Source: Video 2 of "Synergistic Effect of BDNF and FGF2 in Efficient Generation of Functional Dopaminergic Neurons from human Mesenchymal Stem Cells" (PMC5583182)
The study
The authors culture human mesenchymal stem cells (MSC) from bone marrow, adipose tissue and dental pulp, treat them for 12 days with neuronal induction medium containing FGF2, with or without BDNF added on day 9, and compare the cells' shape, markers and calcium responses.

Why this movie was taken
It belongs to the functional test and shows adipose-derived MSC (AD-MSC) that were not induced, the control for the induced AD-MSC. Cells were loaded with 10 µM Fura Red AM, a ratiometric calcium dye, washed, and filmed on a Leica SP8 confocal microscope at 488 and 457 nm; the ratio of the two is the calcium readout. Baseline was recorded first, then 50 mM KCl was added to depolarise the cells. Recordings are stated to last 3 minutes. Single panel: blue signal over a grey image of the cells; the paper does not say which channel the blue is. No clock, scale bar or mark of KCl addition is visible in the two frames seen; frame interval is not given, and many frames are repeats.

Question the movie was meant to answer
Does the dye signal in uninduced AD-MSC change over the recording with KCl addition, and if so when and where?

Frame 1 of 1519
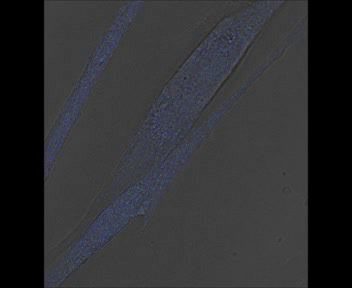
These are uninduced adipose-derived stromal cells, several long spindles lying roughly parallel and one much broader and flatter, the usual fibroblast-like form of MSC. Each holds cytosolic calcium low by pumping it out across the plasma membrane and into the endoplasmic reticulum. Fura Red AM crosses the membrane, and esterases inside trap it, so dye throughout the cell bodies and thin extensions, with little outside, indicates loaded cells with largely intact membranes.

The test is whether 50 mM KCl, which collapses the potassium gradient and depolarises the membrane, raises calcium. In neurons that opens voltage-gated calcium channels; other work finds such channels sparse and variable in undifferentiated MSC, where calcium signals rely more on store release, so a weak response would be plausible here.

The cells are probably at rest, since baseline was recorded first. The dye signal is dim, grainy and fairly even within each cell, with no bright focus or wave front. The broad cell's dark granules are probably vesicles or small lipid droplets. Its fainter signal than the slender cells may reflect thinness or loading rather than lower calcium. Because Fura Red emission falls with calcium at 488 nm excitation, and the displayed channel is unstated, brightness alone cannot give the calcium level.

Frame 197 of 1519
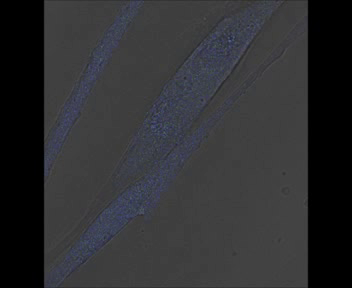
The cells appear to be holding their calcium steady: through roughly the first eighth of the recording, no cell shows a sustained rise or fall in dye signal, and no wave or local flash travels along a spindle. Grain shifts within the cells, but no more than between neighbouring frames. This fits an undisturbed baseline with calcium leak and pumping in balance, though without a mark for KCl it cannot be told from depolarisation without a response. Slow spontaneous oscillations, described in other MSC cultures, are not evident here so far.

The cells also keep their outlines and attachments, with no contraction, rounding or blebbing. In the broad cell, two granular patches persist, with a smoother zone between them that looks clearer now. The patches are probably organelle-rich cytoplasm, and the zone may lie over the nucleus. Slightly crisper edges on the thin process suggest a small focus change, so its fainter dye is not good evidence of a calcium change.

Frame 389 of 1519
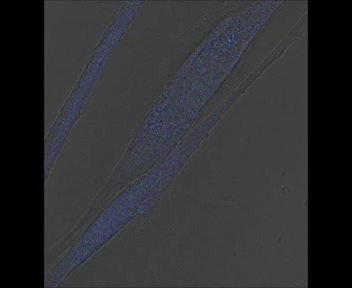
The cells still appear to be holding a steady calcium balance a quarter of the way through the file: the main bodies of the spindles and of the broad cell change by less than a tenth, and no wave crosses them. If KCl has already been added, depolarisation has produced no obvious cell-wide response, but an undisturbed baseline fits equally well.

Small local changes now build up slowly. The broad cell's two granular patches brighten by about a tenth, with a few brighter points, while the thin process loses more than half its dye. Calcium puffs would last about a second, so this gradual trend is not a local release. Fura Red AM is known to enter organelles before esterases trap it, so the points are probably dye in mitochondria, lysosomes or ER coming into the plane. The zone between the patches is now about as grainy as its surroundings, which weakens my suggestion that it overlies the nucleus.

The thin process shows sharper, scalloped edges and keeps its width, and small particles lying beside the cells come into view as well. Together these point to a shift of focus rather than retraction.

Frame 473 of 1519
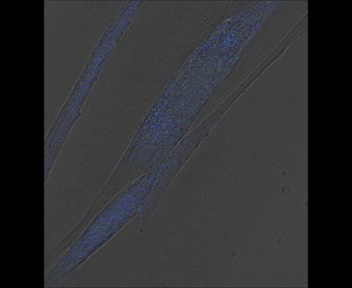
The cells' dye signal now begins a clear, gradual redistribution, after a long stretch with their bodies nearly steady. Within this interval the broad cell's body brightens by almost a fifth and its granular patches by a quarter or so, and the lower spindle's thick core gains about a tenth. At the same time the web and upper margin of the lower spindle lose about half their dye, and the broad cell's tail and the upper spindle start to dim.

This split between thick and thin regions is what a slowly rising confocal plane would produce: it leaves the low-lying edges and moves deeper into the taller cell bodies. The cells' outlines change contrast over the same period, which strengthens the focus reading. A shared calcium rise would not be expected to raise dye emission in one part of a cell while lowering it in another, and no front travels between them. The two-wavelength ratio would separate these explanations.

The onset could still follow fluid added with KCl, which can disturb focus, but the movie does not mark it. The outlines keep their course, so the dye has not been drawn inward by retraction, and nothing here suggests contraction.

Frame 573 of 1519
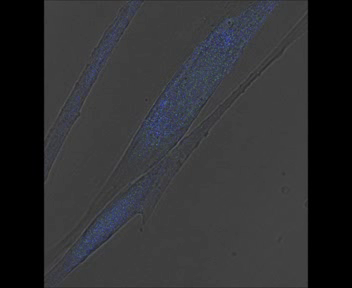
The broad cell's body brightens by about another fifth, so it is not merely holding its signal, while thin regions around it keep fading. The lower spindle's thick core reaches its brightest level near the end of this stretch as its lower tip and side web dim; the upper spindle loses about a fifth, and the broad cell's tail about a quarter. No wave crosses any cell. A focal plane still climbing through cells of unequal height explains this order best: the thinnest parts faded first, the lower core is now near the plane, and the taller broad cell is still filling it. Bleaching could add to the dimming but cannot brighten the body. If the displayed channel is the 488 nm one, a calcium rise should also have dimmed the body.

A compact bright spot on the broad cell's flank, beside the lower granular patch, now stands out, gaining dye faster than the cytoplasm around it and staying in place. A calcium puff would normally fade within about a second and might spread, so this is more probably a dye-filled organelle cluster entering the plane. The cells keep their outlines and attachments, so contraction is not evident.

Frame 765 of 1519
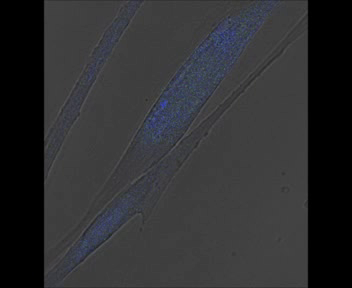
The cells approach a new display level by the halfway point of the file, without a sudden step or a travelling wave. The broad cell's body gains only a few per cent more and then stays level. The lower spindle's thick core has passed its peak and dims by about a sixth, the upper spindle by nearly a third, and the broad cell's tail loses much of what remained. A core that first brightens and then dims is what a plane passing through the middle of a low cell and out toward its top would give, while the taller broad cell stays in it. Bleaching may contribute, but alone it should also have dimmed the broad cell. A KCl-triggered influx would normally start within seconds and move the cells in the same direction; a slow calcium change limited to the spindles cannot be excluded without the two-wavelength ratio.

The bright cluster on the broad cell's flank grows by about a third but neither moves nor spreads, and the cytoplasm around it follows only weakly. Its long persistence strengthens the case for dye held in an organelle cluster, possibly lysosomes or mitochondria, rather than a calcium puff. The cells keep their outlines and attachments, so they are neither contracting nor visibly damaged.

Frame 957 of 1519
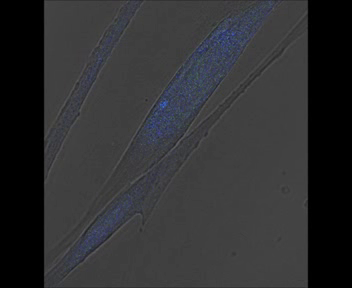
The cells now hold a steady state nearly two-thirds of the way through the file, with no whole-cell step in dye signal and no wave. The broad cell's body stays level to within a few per cent. The spindles' earlier dimming has largely slowed: the lower spindle's core and the upper spindle lose only about a tenth over this stretch. This levelling in all parts together favours a focal plane that has nearly stopped drifting, with the small remaining loss perhaps bleaching.

The broad cell's flank cluster stays in place and, after its sustained rise, only flickers around its high level, dipping and recovering while the surrounding cytoplasm does much the same. Dye-filled organelles shifting slightly through the plane would explain it; repeated local calcium release is possible, but no spread supports it.

If KCl is already in the bath, these uninduced cells probably lack enough voltage-gated calcium entry for an obvious response, or buffer it below detection. In patch-clamp work, under 1% of human adipose-derived MSC had functional voltage-gated calcium channels (PMC6669004). Without the addition time or the ratio, the link to this movie remains a guess.

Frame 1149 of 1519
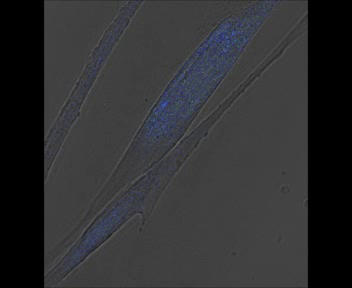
The cells keep their calcium balance through three-quarters of the file: neither the broad cell nor the spindles show a lasting whole-cell change in dye signal, and no front crosses them. The spindles remain near the level they had already settled to, which again argues against strong continuing bleaching.

The broad cell's flank cluster dips slightly and recovers without leaving its place or spreading. Vesicles carried by motors along microtubules would usually have shifted by now, so this is probably an anchored group of dye-filled organelles. The granular patch near the cell's upper shoulder looks a little brighter at the end, but it flickers similarly from frame to frame and is not a clear local response.

High KCl left in the bath would keep the membrane depolarised, so even a slow influx would have time to build up. None is obvious, but without the addition time or the ratio, a small response cannot be excluded.

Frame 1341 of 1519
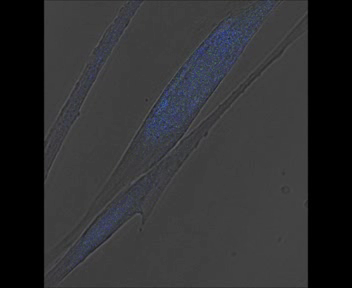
The cells still show no calcium response nearly nine-tenths of the way through the file. Dye signal in the broad cell and both spindles stays within its usual flicker, and no wave or shared step crosses them. The broad cell's flank cluster holds its place, then looks weaker and more diffuse at the end. It has dipped and recovered before, so this is probably dye-filled organelles shifting slightly through the plane rather than emptying of a calcium store, which should also have changed the signal in the cytoplasm around them.

By this late stage KCl has probably been added, and the flat signal fits cells with too few voltage-gated calcium channels for a detectable influx. The movie does not prove that, because no stimulus known to raise calcium, such as an ionophore, is shown making this dye respond. The cells keep their outlines and attachments, with no sign of contraction or swelling.

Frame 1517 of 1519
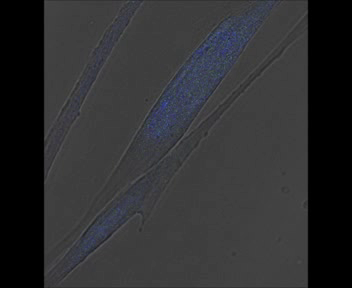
The cells end the recording much as they have been since its midpoint, with no visible calcium response: dye signal in the broad cell stays within its usual flicker, the spindles are slightly dimmer, and no wave or shared step appears. The broad cell's flank cluster, diffuse at the last note, becomes compact again in the same place, which further weakens store emptying and supports anchored, dye-filled organelles shifting through the plane.

Across the whole movie, the one sustained change is a two-way shift that set in about a quarter of the way through and was largely over by the midpoint: the broad cell's body gained about half its starting signal while the spindles and thin margins lost theirs. Probable focal drift through cells of unequal height explains both. If KCl was added, uninduced AD-MSC probably have too few voltage-gated calcium channels to turn depolarisation into a large influx. In cells relying on store-operated channels, depolarisation even reduces the electrical drive for calcium entry. The intact outlines argue against gross damage, but without the ratio, the addition time or a positive control, a small response remains possible, and could be hidden beneath the drift.

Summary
These uninduced adipose-derived MSC are fibroblast-like cells that keep cytosolic calcium low by pumping it out and into the ER. Fura Red, trapped inside by esterases, should reveal any influx when KCl depolarises them. No single-frame step and no travelling wave appeared, but the dye pattern made one clear transition. For about the first quarter of the file the cell bodies were nearly steady, while the thin process faded slowly. From about frames 370 to 420 (roughly 45 to 50 s if the file spans the stated 3 minutes evenly) several regions began to change, each gradually and in an order that follows cell height: the lower spindle's web and margins faded first, then the broad cell's tail and the upper spindle. The lower spindle's core brightened until about 573 and then dimmed, and the broad cell's body rose by about half, mostly by 600, and stayed there. Outline contrast changed over the same period, and particles lying beside the cells came into focus, so a focal plane moving through cells of different height probably explains the pattern. A change in cell height could contribute; bleaching could add to the dimming but not cause the brightening. From 765 to 1517 the pattern held, with slight further spindle dimming. Outlines stayed intact, without contraction or rounding.

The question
The movie answers this partly. The dye signal does change, mainly between frames 390 and 700, but in opposite directions in different cells and parts of cells, so it does not read as a calcium response. Its onset could follow KCl addition: in other movies of this series, a disturbance of the field is followed by dye changes and a change in the transmitted image, and in uninduced dental pulp MSC thin cells likewise fade as particles come into focus. Adding fluid may therefore move the focal plane; that is a guess here, since nothing marks the addition. In AD-MSC induced with FGF2 and BDNF, displayed dye rises much more, in both cells, right after such a disturbance, though the transmitted image also shifts there. Little voltage-gated entry in uninduced cells fits other work: under 1% of human adipose-derived MSC had functional channels (PMC6669004), and uninduced bone marrow MSC showed no net calcium change with 50 mM KCl (PMC4190371). This movie does not prove it. The addition time, displayed channel and 488/457 ratio are missing, and it includes no positive control, so a small or slow calcium change remains possible.

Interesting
First, the broad cell's dye becomes concentrated in its body, with a fairly sharp boundary before its tail (765 to 1517). The body may be thick, organelle-rich cytoplasm and the tail a thin sheet. I am moderately confident; confocal z-stacks with a volume dye and an ER or mitochondrial marker would test it. A calcium difference would need the ratio.

Second, the flank cluster starts to brighten at about frame 400, rises to more than three times its starting level by 765, then flickers in place with a slow decline to the end. It is probably an anchored group of dye-filled organelles that entered the plane, though repeated local calcium release is possible. My confidence is moderate that it is an organelle group and low about which kind. LysoTracker, MitoTracker and fast ratiometric imaging would separate these.

Third, the lower spindle's thin process has a scalloped edge, and a spur with a small bead beyond its tip stands out beside the spindle. The bead is faint in the first frames and keeps its position, so sharper focus probably revealed a structure already there, perhaps adhesion sites and a retraction fibre. My confidence in that identity is low; paxillin and membrane labels, filmed for hours in fixed focus, would show whether they form or retract.

